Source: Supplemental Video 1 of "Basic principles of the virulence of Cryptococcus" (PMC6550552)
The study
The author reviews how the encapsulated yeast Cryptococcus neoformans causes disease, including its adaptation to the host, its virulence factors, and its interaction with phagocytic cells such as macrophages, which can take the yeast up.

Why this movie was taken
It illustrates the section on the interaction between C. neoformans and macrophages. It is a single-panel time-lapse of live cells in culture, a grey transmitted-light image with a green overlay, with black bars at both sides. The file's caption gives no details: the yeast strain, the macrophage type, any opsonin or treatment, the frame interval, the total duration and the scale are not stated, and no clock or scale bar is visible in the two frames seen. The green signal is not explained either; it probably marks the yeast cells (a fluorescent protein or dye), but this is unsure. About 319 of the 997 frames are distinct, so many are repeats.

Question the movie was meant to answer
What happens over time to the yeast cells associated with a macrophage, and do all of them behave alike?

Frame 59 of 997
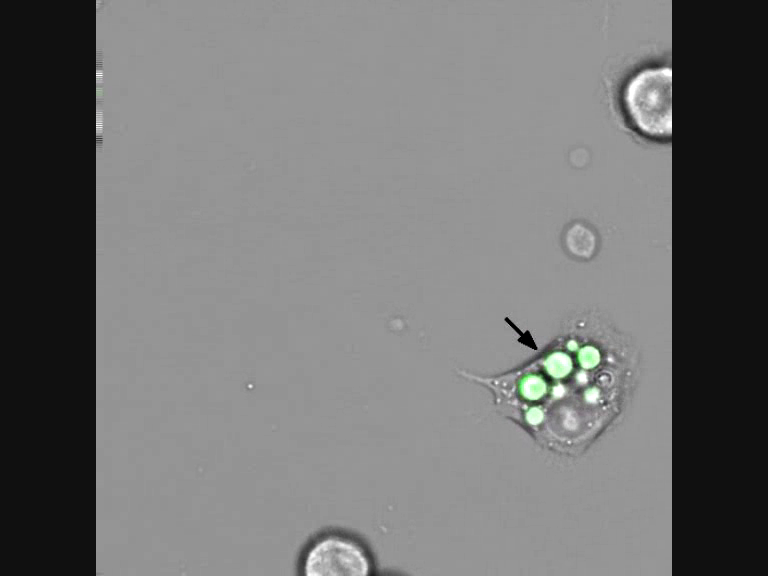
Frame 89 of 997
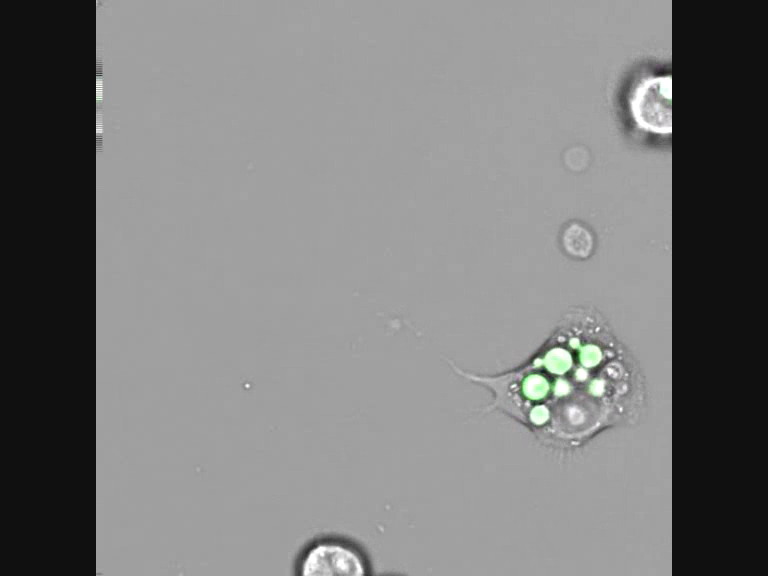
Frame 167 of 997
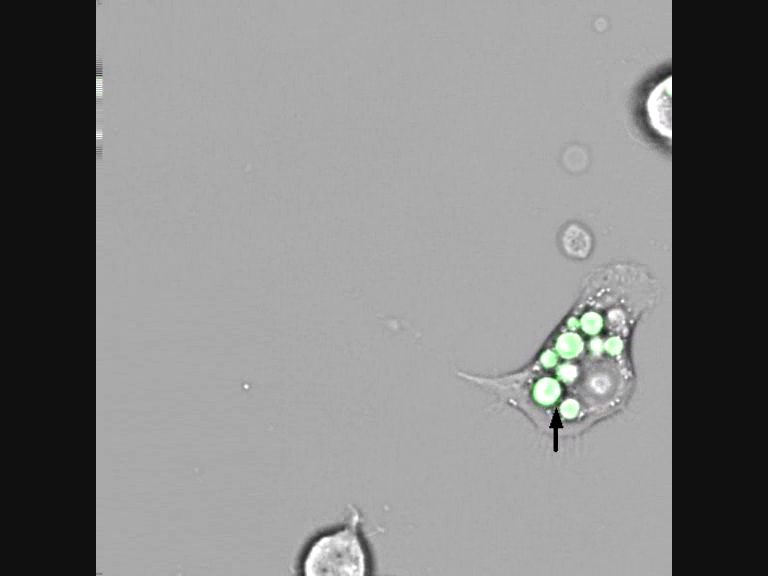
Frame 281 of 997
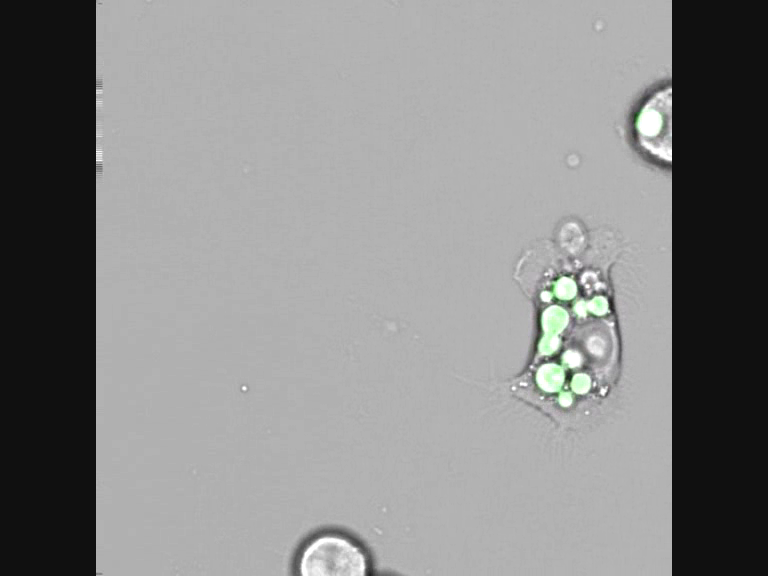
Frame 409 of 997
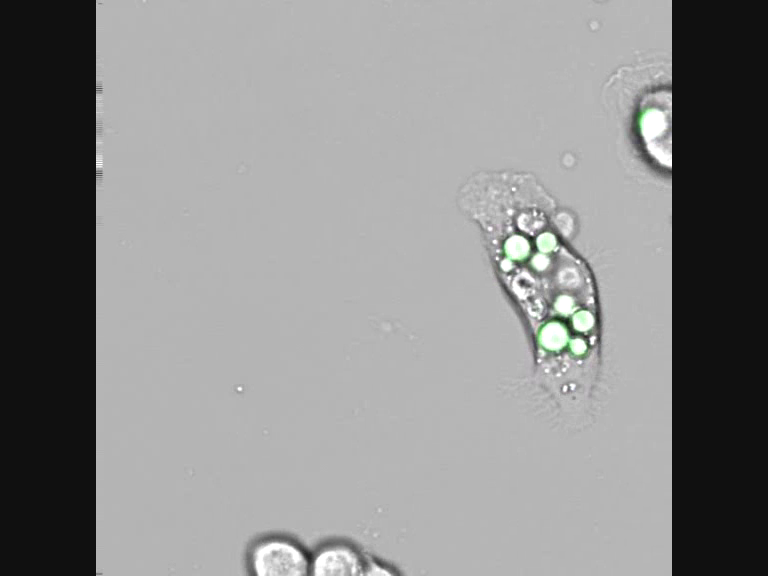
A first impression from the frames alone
A yeast loses its round shape and its narrow neck long before it dies. Seen: the pair is a round mother with a narrow-necked bud at about 143-171. From about 199 the mother is drawn out, and by 281-341 it is pear-shaped with a broad junction, still fully labelled. The other labelled yeasts stay round. Known: the fungal wall normally fixes cell shape and the bud neck stays narrow. Inference: the wall or septum may have been weakening well before contents were lost, which would make shape an early predictor of death. A failed cytokinesis that widened the neck is another option.

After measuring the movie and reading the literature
One yeast neck looks wider before joint death
In one of one dying yeast pair inside a macrophage, the junction between mother and bud looked about three times wider over roughly three hours before both collapsed together, but three other wide-looking junctions in the same macrophage were not followed by death, so shape did not foretell death here.

The prediction that a misshapen yeast is a dying yeast came out against. In this macrophage one of one dying pair had a wide-looking junction, but three other wide-looking junctions were not followed by death. Pair C looked pear-shaped at frames 751-767, with a 9-10 px junction as wide as its bud, was narrow again by 785 and was alive at 995. The junction between pair B's bud and its own daughter widened from 5.75 to 8-10.75 px and stayed labelled to the end. Two overlapping yeasts, D, gave a false neck of 10-11.5 px and did not collapse.

The change in the dying pair, A, is nevertheless seen. Its junction rises from 4.6 px (frames 160-179) to 8.0 (200-219), 12.6 (240-259) and 16.1 px (300-339) in the green channel; relative to its bud it is wider and lasts longer than B's bud-granddaughter junction or D. Two mother-bud necks measured over the same period stay narrow, and B's remains at or below 7.5 px to frame 995. The mother's width and aspect ratio do not change, so the first reader's 'drawn out' mother and a general wall weakening are not supported. The brightfield channel is too noisy to confirm the widening.

Plain overlap of two spheres is unlikely for A, because the centres stay about 24 px apart where about 17 px would be needed. But from frame 239 a bright, out-of-focus lobe lies over the bud and junction. Mother, bud and lobe vanish together between frames 363 and 365, while the neighbouring yeast stays bright. The lobe was thus probably part of the pair: a bulging junction or a second attached bud.

Cause is untested. Incomplete cytokinesis with a broadened neck (35%) and a hidden second bud (32%) are nearly level, and optical effects (23%) gained weight from pair C. Shared cytoplasm is only inferred from joint collapse; a shared phagosome would do the same. Z-stacks, a septum marker and photobleaching of one half are needed and cannot be had from this file.

The author marks this pair as killed and says that some yeasts are eliminated while others replicate; shape was not mentioned in the passages found. Wide necks at host temperature are known in ras1 mutants, and swelling in phagosomes goes with survival in Candida. What is left as new is one pair followed from apparent junction widening to joint collapse.

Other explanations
1) A second, still attached bud growing from the junction out of focus, about 32%. For: white lobe from 239, bud-side width 16 to 23 px, pair area about 900 to 940-1065 px; the lobe vanishes with the pair; mothers with several attached daughters are known. Against: no separate round outline; neck plateaus by about 300; no third body seen in the ghost.
2) Optical: tilt, focus, halo in a clipped overlay, about 23%. For: pair C looks pear-shaped at 751-767 and is narrow again by 785; pair D's false neck; lobe looks out of focus; red channel inconclusive. Against: in A it lasts over 100 frames with centres about 24 px apart.
3) General wall weakening by the macrophage before lysis, as first proposed, about 5%. For: collapse follows; dark spot at the junction shortly before. Against: mother keeps width and aspect. A local weakness at the neck is not excluded.
4) An independent yeast over the neck, or squeezing by the host, about 5%. The neighbouring yeast is tracked separately and stays bright after the collapse; an independent third cell would have to die in the same interval; squeezing should narrow the mother.

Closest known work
Nearest: PMC3738472 (passages opened). C. neoformans ras1 mutants at 37 C lose septins from the neck and show wide bud necks, misshapen or multiple buds (42.9% of budded cells, 2.8% in wild type). Same: wide neck at host temperature. Differs: mutant, culture, no macrophage, no following to death. Note that 2.8% abnormal buds occur in wild type anyway.
PMC11482207 (opened): Candida hyphae swell in macrophage phagosomes; GFP loss, permeability and refractive change mark death together; swollen compartments die less. Same: shape change and death signature. Differs: species, form, opposite link to death.
PMC5471349 (passages): fluconazole leaves daughters attached, but septa form.
PMC11050866 (passages): old cells occasionally ellipsoidal or trimera-like; not followed to killing.
PMC4363446 (passages): Plb1 concentrates at bud necks; budding failure discussed.
PMC7735571 (abstract): septins needed at 37 C.
PMC1988836 (passages): macrophage time-lapse on transfer and vacuoles.
Left as new: one pair followed from apparent junction widening to joint collapse.

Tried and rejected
Shape predicts death: came out against, 3 of 3 other wide junctions survive. Two-sphere overlap for A: rejected by centre distance. Small yeast alongside: tracked separately and survives, though it touches the bud at about 177-219. Mother elongation: no trend. Red-channel width: inconclusive. Green level before death: clipped. Automatic tracks of B after about 320 and D after about 340 failed, not used. A check B aspect values and C zeros come from imperfect axes, not used. Second labelled death as a repeat: none noticed in sampled frames.

